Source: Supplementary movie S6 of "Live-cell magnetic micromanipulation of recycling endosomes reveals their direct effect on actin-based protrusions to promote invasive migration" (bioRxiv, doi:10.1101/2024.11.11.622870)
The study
The authors use a magnetic tip to apply force to Rab25, a regulator of recycling endosomes, inside living A2780 human ovarian cancer cells, and examine the cell edge and F-actin. Rab25, switched on from its own gene with doxycycline, carries mCherry and an anti-GFP nanobody, so it can bind microinjected GFP-coated magnetic nanoparticles (GFP-MNPs).

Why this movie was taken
It tests the role of FMNL1, an actin-assembly protein of the formin family. The cells have one edited FMNL1 allele and received an siRNA pool against FMNL1; they sit on fibronectin-coated glass. Left: brightfield merged with F-actin (Lifeact-iRFP670, multicolour intensity scale); the magnetic tip is the dark shadow. Middle: GFP-MNPs (green), with a zoomed inset merging F-actin (blue), GFP-MNPs and Rab25; a red arrowhead marks a site of interest. Right: Rab25 (orange). A title card comes first. Spinning-disk confocal, about 37 min in total; frames every 2 s before the magnet approaches (00:00-01:10), 5 s while it is adjusted (03:00-05:15), then 30 s. Clock in min:s. Scale bar 10 µm.

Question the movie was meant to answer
In FMNL1-depleted cells, what happens to the nanoparticles, Rab25, F-actin and the cell edge when the magnetic tip is brought near?

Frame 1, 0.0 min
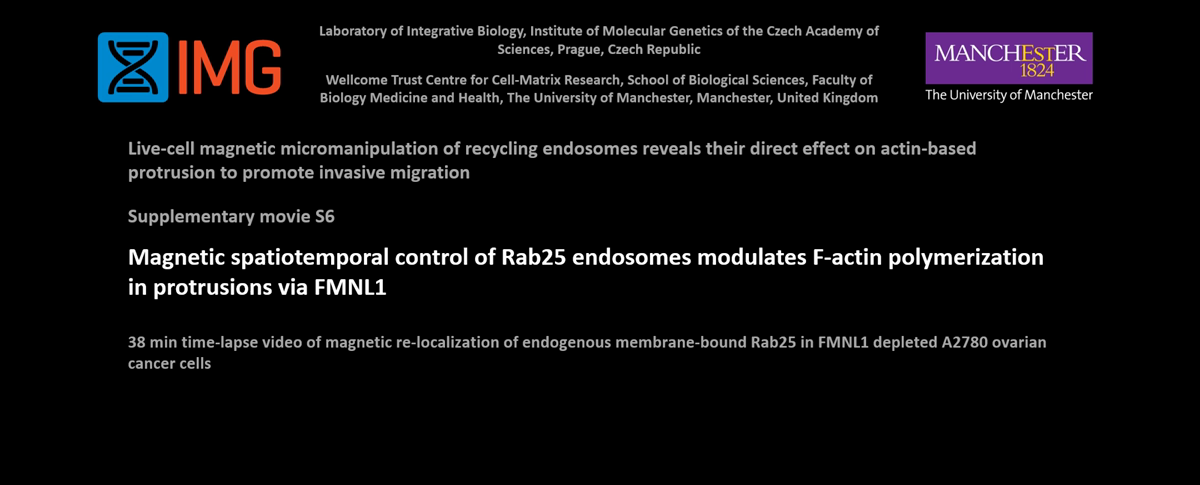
Rab25 is a small GTPase on recycling endosomes, the compartments that return internalised cargo to the plasma membrane. In its GTP-bound form it sits on the membrane and recruits effectors; in other work on A2780 cells it binds α5β1 integrin, keeps it cycling near protrusion tips and promotes invasive migration on fibronectin-rich matrix. Protrusion itself depends on actin filaments growing against the membrane. Formins such as FMNL1 nucleate filaments or stay on their growing ends and speed elongation, so a Rab25 endosome arriving at the edge could deliver or activate that machinery locally.

The experiment tests this link by force. The anti-GFP nanobody on Rab25 captures GFP-MNPs, so a magnetic tip should drag Rab25, and probably its endosomal membrane, toward one part of the cell edge. With FMNL1 depleted, Rab25 might still accumulate there while Lifeact-labelled F-actin and the edge respond weakly, which would place FMNL1 downstream of Rab25 delivery. Residual FMNL1, other formins or Arp2/3 could still support some protrusion.

No cell is visible yet: this title card only names the FMNL1-depleted condition and the claim being tested, so the resting state of nanoparticles, Rab25 and actin remains to be seen.

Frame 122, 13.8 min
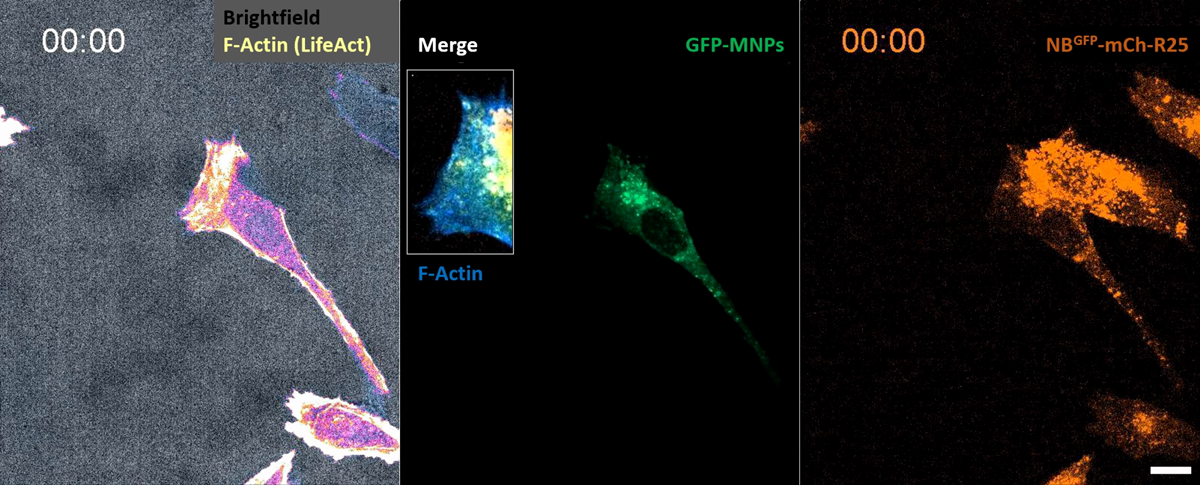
This is the system at rest: the movie's own clock reads 00:00 and no tip shadow is present, so nothing has yet been pulled. The injected cell is already polarised, with a broad, Lifeact-rich end, spiky at its margins, and a long, narrow process edged by F-actin cables. FMNL1 depletion has therefore not abolished actin assembly or cell shape; residual FMNL1, other formins and Arp2/3 probably maintain them.

GFP-MNPs fill the cytoplasm but spare the nucleus. They are densest, with bright puncta, between the nucleus and the broad end, and scattered puncta run along the process. Rab25 puncta share much of this distribution, consistent with nanobody capture on endosomes, although overlap alone cannot prove binding.

The brightest Rab25 mass extends beyond the injected cell's outline and lacks matching GFP-MNP and Lifeact signal, so it probably belongs to an uninjected, overlapping neighbour. Later Rab25 changes there must be checked against the GFP-MNPs.

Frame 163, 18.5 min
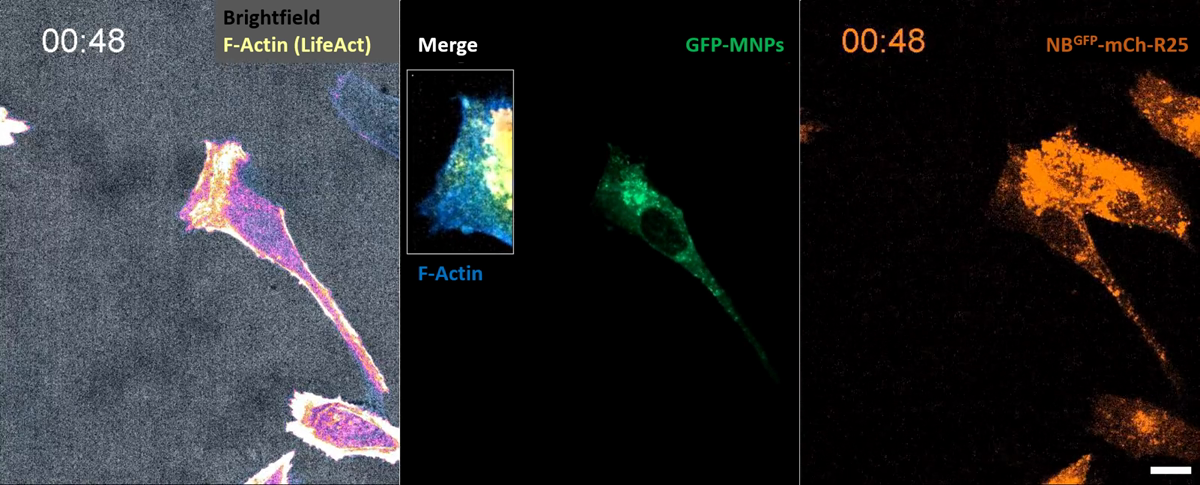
Over these 48 s by the movie's clock, still without a magnet, the cell holds a steady state. Its outline, spiky broad end and long process stay in place, and the Lifeact-rich edges keep their pattern. Actin and membrane probably keep turning over, but assembly and retraction balance at this scale, so neither adds net area.

Individual Rab25 puncta shift slightly between frames while the overall distribution persists, as expected if endosomes jiggle or make short motor-driven runs without a net bias. GFP-MNPs likewise stay densest between the nucleus and the broad end, with no drift toward any edge. This is the baseline: later one-sided accumulation would stand out against it, although under a minute cannot exclude slow spontaneous protrusion.

The bright Rab25 mass contains its own nucleus-like void, separate from the injected cell's nucleus, which strengthens the reading that it is an overlapping neighbour.

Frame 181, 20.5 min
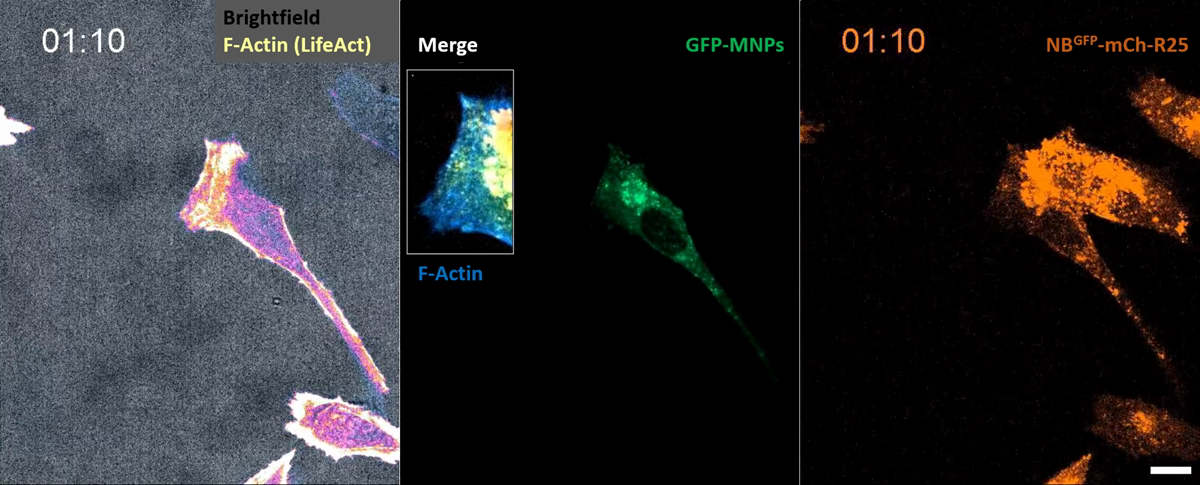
The injected cell does not visibly change over these 22 s, which complete the resting baseline at 01:10 on the movie's clock, with no tip shadow yet. The Lifeact-rich corners of the broad end and the actin-lined margins of the process hold their positions, so the FMNL1-depleted edge is neither advancing nor retracting measurably.

Larger Rab25 puncta along the process stay almost in place while the finer ones flicker. The larger ones are probably tethered or crowded endosomes, and the finer ones may be small carriers moving in and out of the focal plane. GFP-MNPs remain concentrated between the nucleus and the broad end, with only sparse signal toward the outer edge there, leaving room for an accumulation to be seen. The recording schedule skips from 01:10 to 03:00, so any difference at the next time point could include spontaneous movement during that gap as well as a response to the magnet.

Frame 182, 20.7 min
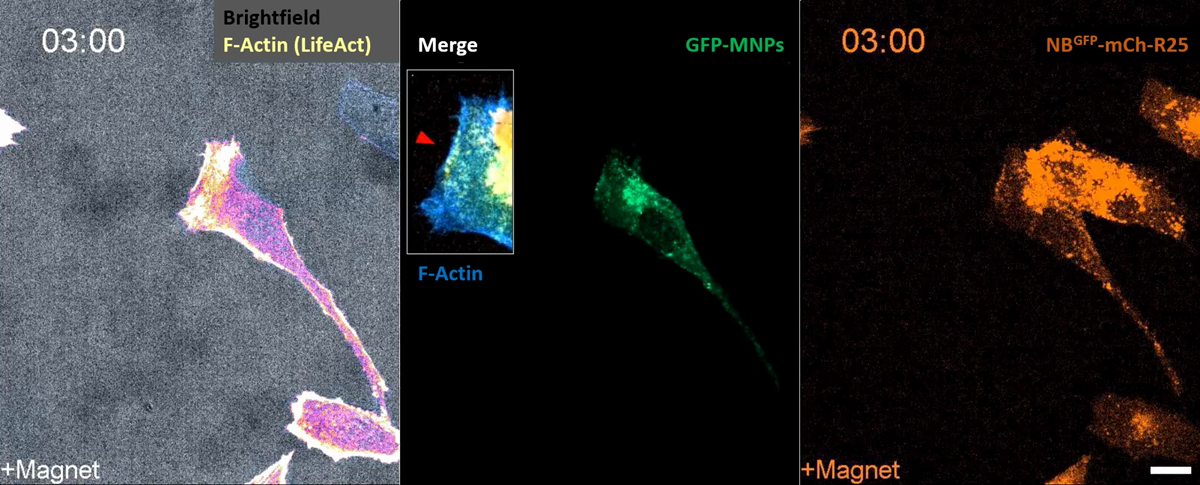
The FMNL1-depleted cell already holds a line of particles at the margin beside the arrowhead in this first image labelled as magnet-on. GFP-MNPs that were only scattered there at 01:10 now trace the concave outer margin of the broad end, about 1.6 times as bright as the cytoplasm behind them, against 1.0-1.2 times at rest. The injected cell's Rab25 forms a matching broken rim that was also absent before. A paired gain fits nanobody-linked endosomes being drawn to this edge during the unrecorded 110 s, although no tip shadow is visible and spontaneous transport cannot be excluded. Most GFP-MNPs stay between the nucleus and the broad end.

The margin lies only about 0.5 µm farther out than at 01:10 and stays concave between its two actin-rich corners, so there is no real protrusion.

The nuclear void is less distinct while the actin rim is stronger, which suggests a focal plane nearer the glass. That could exaggerate the line and the small edge shift, and it means the Lifeact gain cannot be read as magnet-induced assembly.

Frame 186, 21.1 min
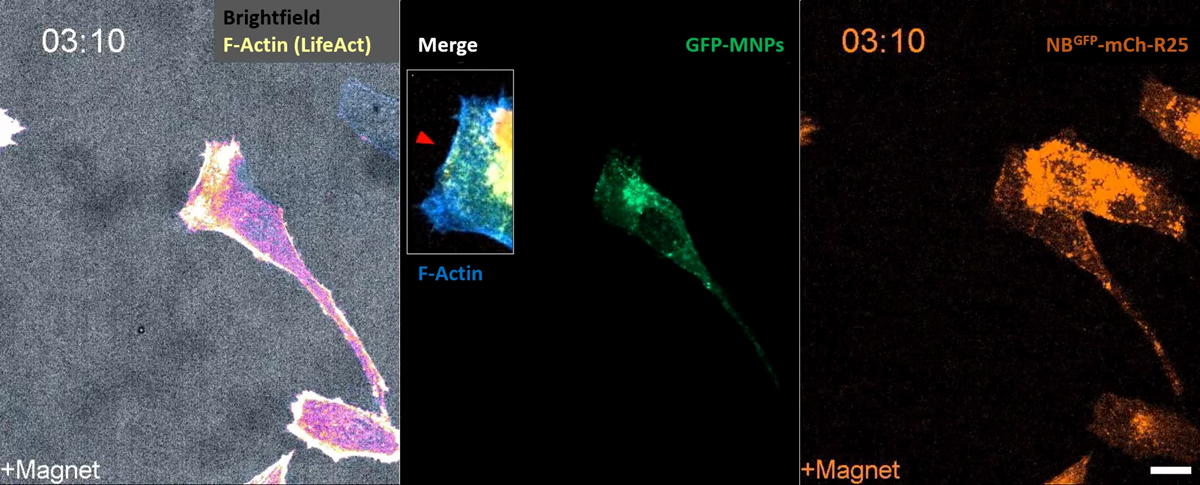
The FMNL1-depleted cell neither protrudes nor gathers more particles over these 10 s with the magnet reported on. The broad end keeps its concave margin between two actin-rich corners, and its long process stays in place. Lifeact shows no gain at the arrowhead, so no net actin assembly is pushing that edge outward.

The line of GFP-MNPs along the margin and the broken Rab25 rim that matches it hold steady in brightness and position through all three images, so they are not flicker. Endosomes and their particles are probably held against the cortex or membrane there, either by a magnet still out of view or by an attachment already made. The bulk of the particles remains beside the nucleus and has not been displaced.

The tip shadow is still absent, so the strength and direction of the pull are unknown. A steady line with a steady edge is the first hint that particle capture and protrusion can be separated in this cell, but 10 s is far too short to test whether FMNL1 is required.

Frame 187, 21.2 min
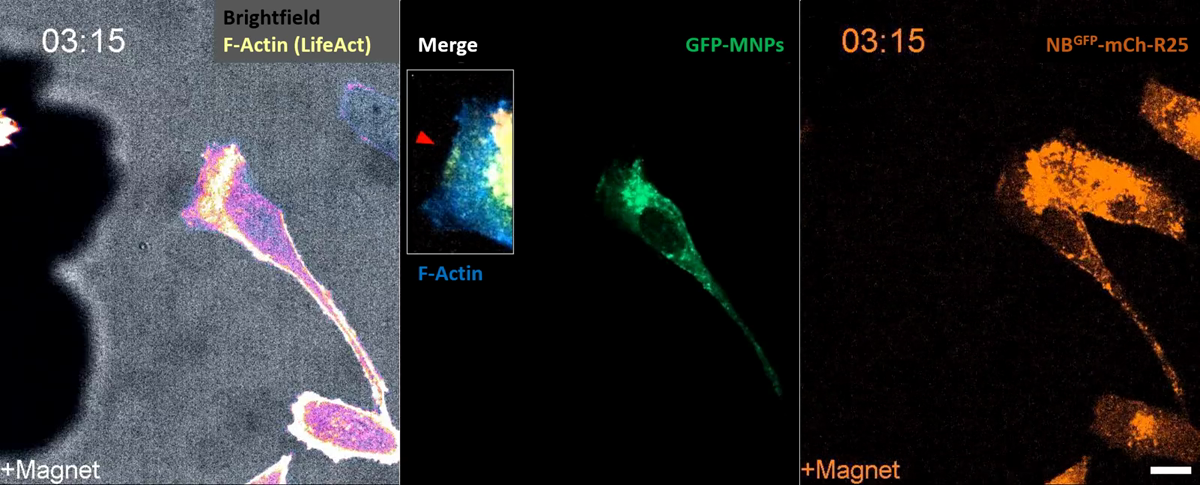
The magnetic tip now stands about 15 µm from the cell's broad end, facing its outer margin, so the pull on the GFP-MNPs should be directed toward that edge. Five seconds on, the FMNL1-depleted cell has not advanced: both corners of the broad end and the margin between them keep their arrangement.

Lifeact falls along that margin and in the corners but stays strong further inside, while the nuclear void sharpens in the GFP-MNP signal. Abrupt actin disassembly with no edge movement is unlikely; positioning the tip probably shifted focus to a plane higher in the cell, away from the basal actin.

The line of GFP-MNPs at the arrowhead dims with this shift but stays distinct, about twice as bright as the cytoplasm behind it, and a short Rab25 streak lies with it. The line therefore survives a change of focal plane, which makes a purely optical origin less likely. It was there before the tip came into view, so this appearance of the tip did not create it. Most GFP-MNPs remain clustered between the nucleus and the broad end.

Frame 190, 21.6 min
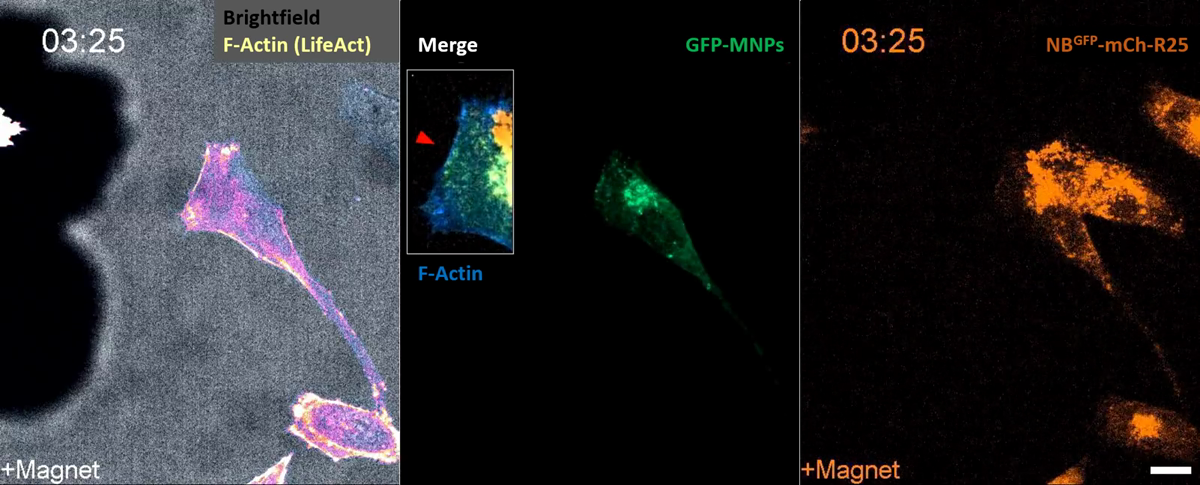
The FMNL1-depleted cell still holds its edge 10 s after the tip arrived. Its two front corners stay put and the margin between them remains concave. Lifeact now resolves a thin actin bundle along that margin and bright foci at the corners. This is the arrangement expected when contractile actin is strung between adhesive corners, so this edge looks tensed rather than protrusive.

GFP-MNPs still trace the margin beside the arrowhead at 03:20 and 03:25, so the captured particles persist. By 03:25 fine puncta are also visible across the broad end. The Rab25 rim can be followed at 03:20 but fades into a generally weaker Rab25 signal at 03:25.

Neither the spread of puncta nor the loss of the Rab25 rim can be read as transport: the nuclear void blurs, the process dims and neighbouring cells lose their thick Lifeact rims in the same 5 s step, so focus probably dropped toward the glass. Most GFP-MNPs remain beside the nucleus.

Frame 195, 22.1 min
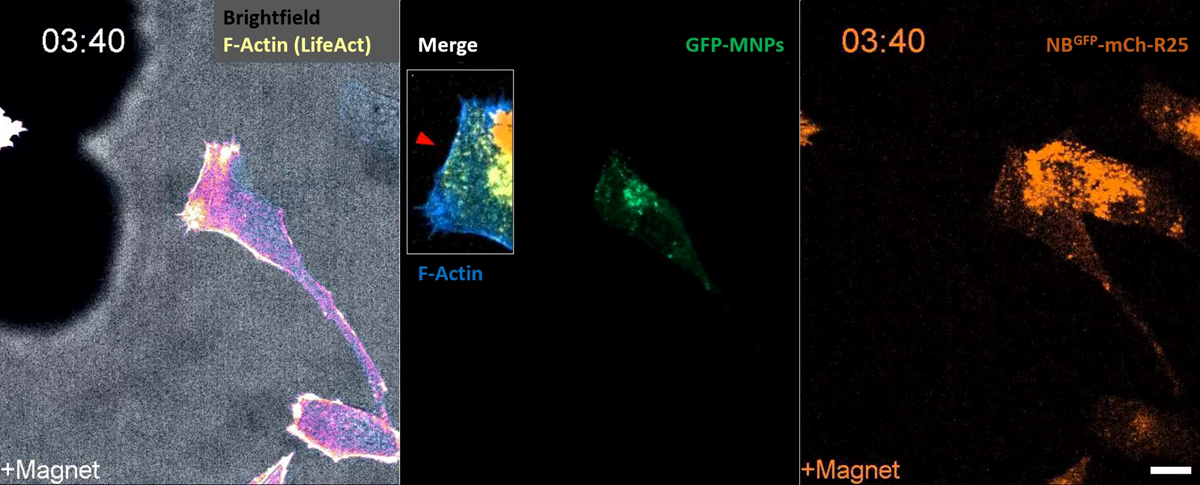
The FMNL1-depleted cell keeps its broad end fixed for another 15 s, even as the tip is repositioned so that one of its lobes faces the lower front corner. Lifeact sharpens fine spikes at that corner, but the corner itself and the concave margin do not advance. The spikes are probably filopodia or adhesive retraction fibres brought into focus rather than new growth: Lifeact at the broad end brightens, nearly disappears and returns within 10 s, and the GFP-MNP signal drops out and returns on its own at 03:30, all while the outline stays put. Focus or acquisition jumps explain this better than actin or particle turnover.

Rab25 gives the steadier signal. Its puncta follow the margin beside the arrowhead from 03:30 to 03:40, and at 03:35 and 03:40 they lie among GFP-MNPs that again trace the same edge, consistent with nanobody capture. Other shared puncta are scattered across the broad end. The captured particles therefore outlast the jumps, while the main GFP-MNP pool remains beside the nucleus, probably held by crowding and endosome tethering.

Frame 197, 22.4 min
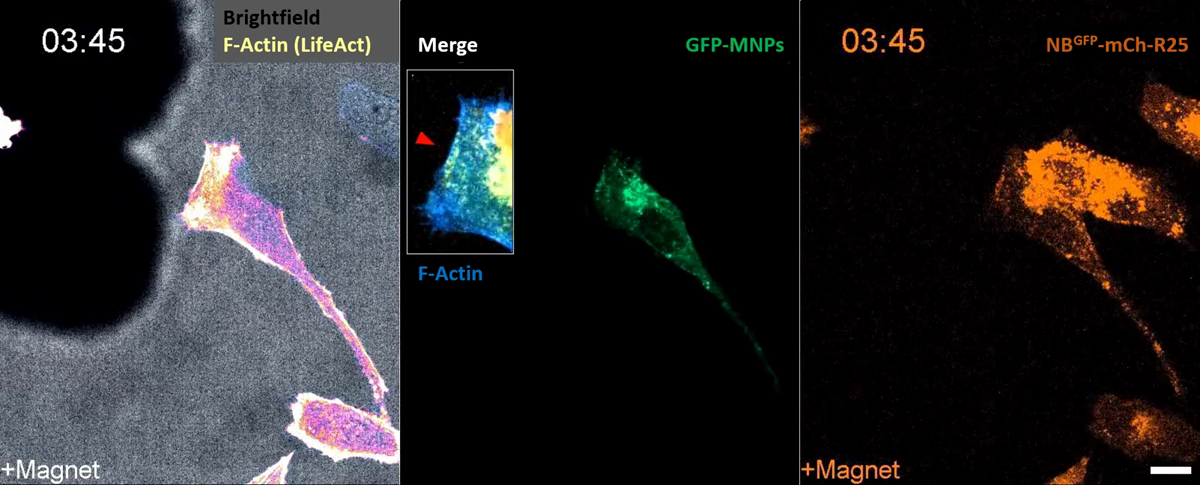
The FMNL1-depleted cell still does not protrude, although the tip has moved roughly 11 µm closer in 5 s and its lower lobe now sits about 5 µm from the lower front corner. Magnetic force rises steeply as the gap narrows, so this is probably the strongest pull so far. The concave margin and both corners nevertheless keep their outline.

Lifeact rises across the broad end, but also along the process and around the neighbour below, which is not facing the tip closely. GFP-MNPs and Rab25 brighten throughout the cell too, including the far process, and the uninjected neighbour's Rab25 gains as well. A shared rise in all three markers points to a focus change as the tip moved, not to local actin assembly or fresh Rab25 recruitment.

The GFP-MNP line and its Rab25 rim remain clear beside the arrowhead, but they brighten no more than the rest of the cell, so the closer tip has not visibly drawn in more endosomes within 5 s. The main pool stays beside the nucleus. The edge holds although particles and some Rab25 are already there, but this is too early to judge FMNL1's role.

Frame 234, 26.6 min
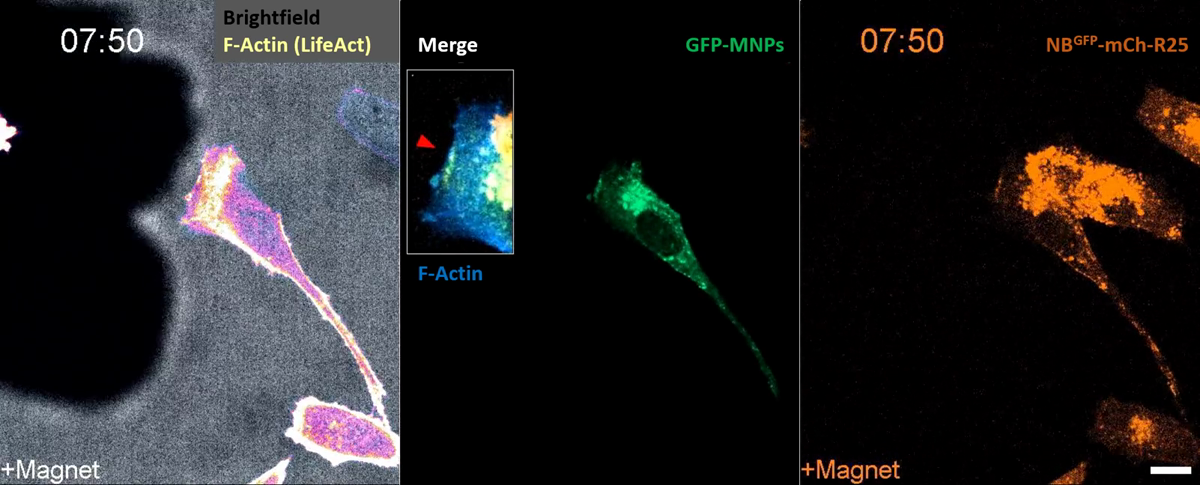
The FMNL1-depleted cell keeps GFP-MNPs at the margin facing the magnet for these four minutes without a sustained advance. The line beside the arrowhead changes little in brightness from 04:05 to 07:50, at over twice the cytoplasm behind it, and narrows into a streak along the membrane. The nuclear void stays sharp throughout, so focus is a poor explanation. A broken Rab25 rim lies along the same stretch, so some endosomes are probably held there too, though the main GFP-MNP pool remains beside the nucleus.

The margin flattens slightly, reaching at most about 0.8 µm beyond its resting position by 04:10, and then stops, even after the tip is shifted so its upper lobe faces this edge. Between 06:50 and 07:50 a rounded, actin-rimmed knob about 1 µm across, containing GFP-MNPs, appears just below the streak; it looks more like a small bleb than a lamellipodium. Lifeact is strongest in a band set back from the margin and shows no sustained rise at the streak.

Particle and Rab25 capture therefore seems separated from actin-driven advance, as expected if FMNL1 acts downstream. Insufficient force or a slower response could still explain the nearly static edge.

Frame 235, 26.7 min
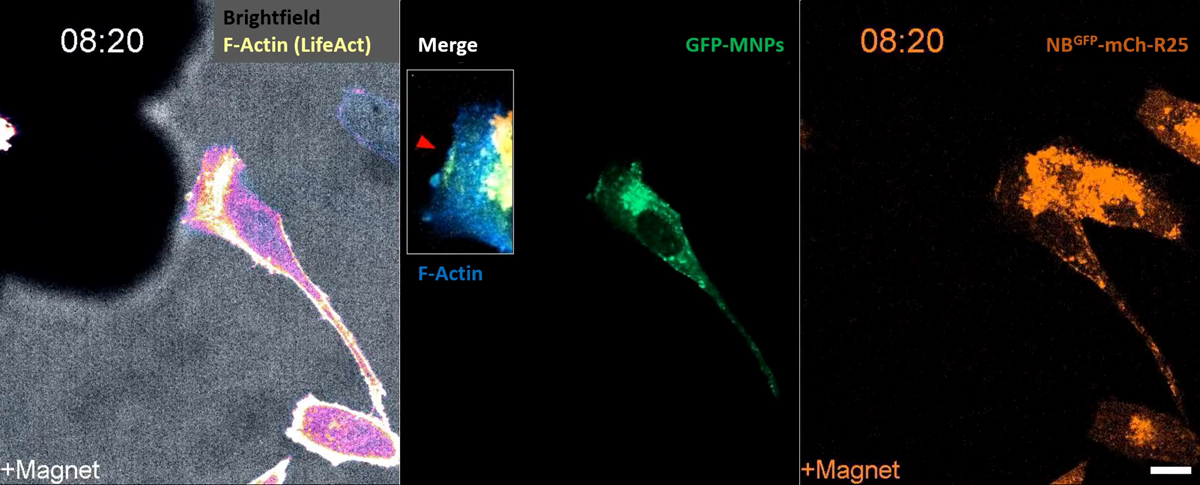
The FMNL1-depleted cell does not answer a further repositioning of the magnet. In these 30 s the tip shifts so that its lower lobe now faces the concave margin, only about 4 µm away and nearer still to the lower front corner. This probably keeps the pull on that margin strong and directs it more squarely outward, yet both corners and the margin between them hold their positions.

The GFP-MNP streak stays at the arrowhead without clearly growing, so these particles are probably held against the cortex or membrane. Rab25 keeps its broken rim along the same stretch, and the main pool remains beside the nucleus.

Lifeact remains strongest in the set-back band. The small bleb-like knob near the lower corner, which carries an actin rim and GFP-MNPs, becomes a clearer ring but does not lengthen, so it is not growing into a protrusion. Weak force becomes a less likely reason for the static edge, but a response slower than 30 s remains possible.

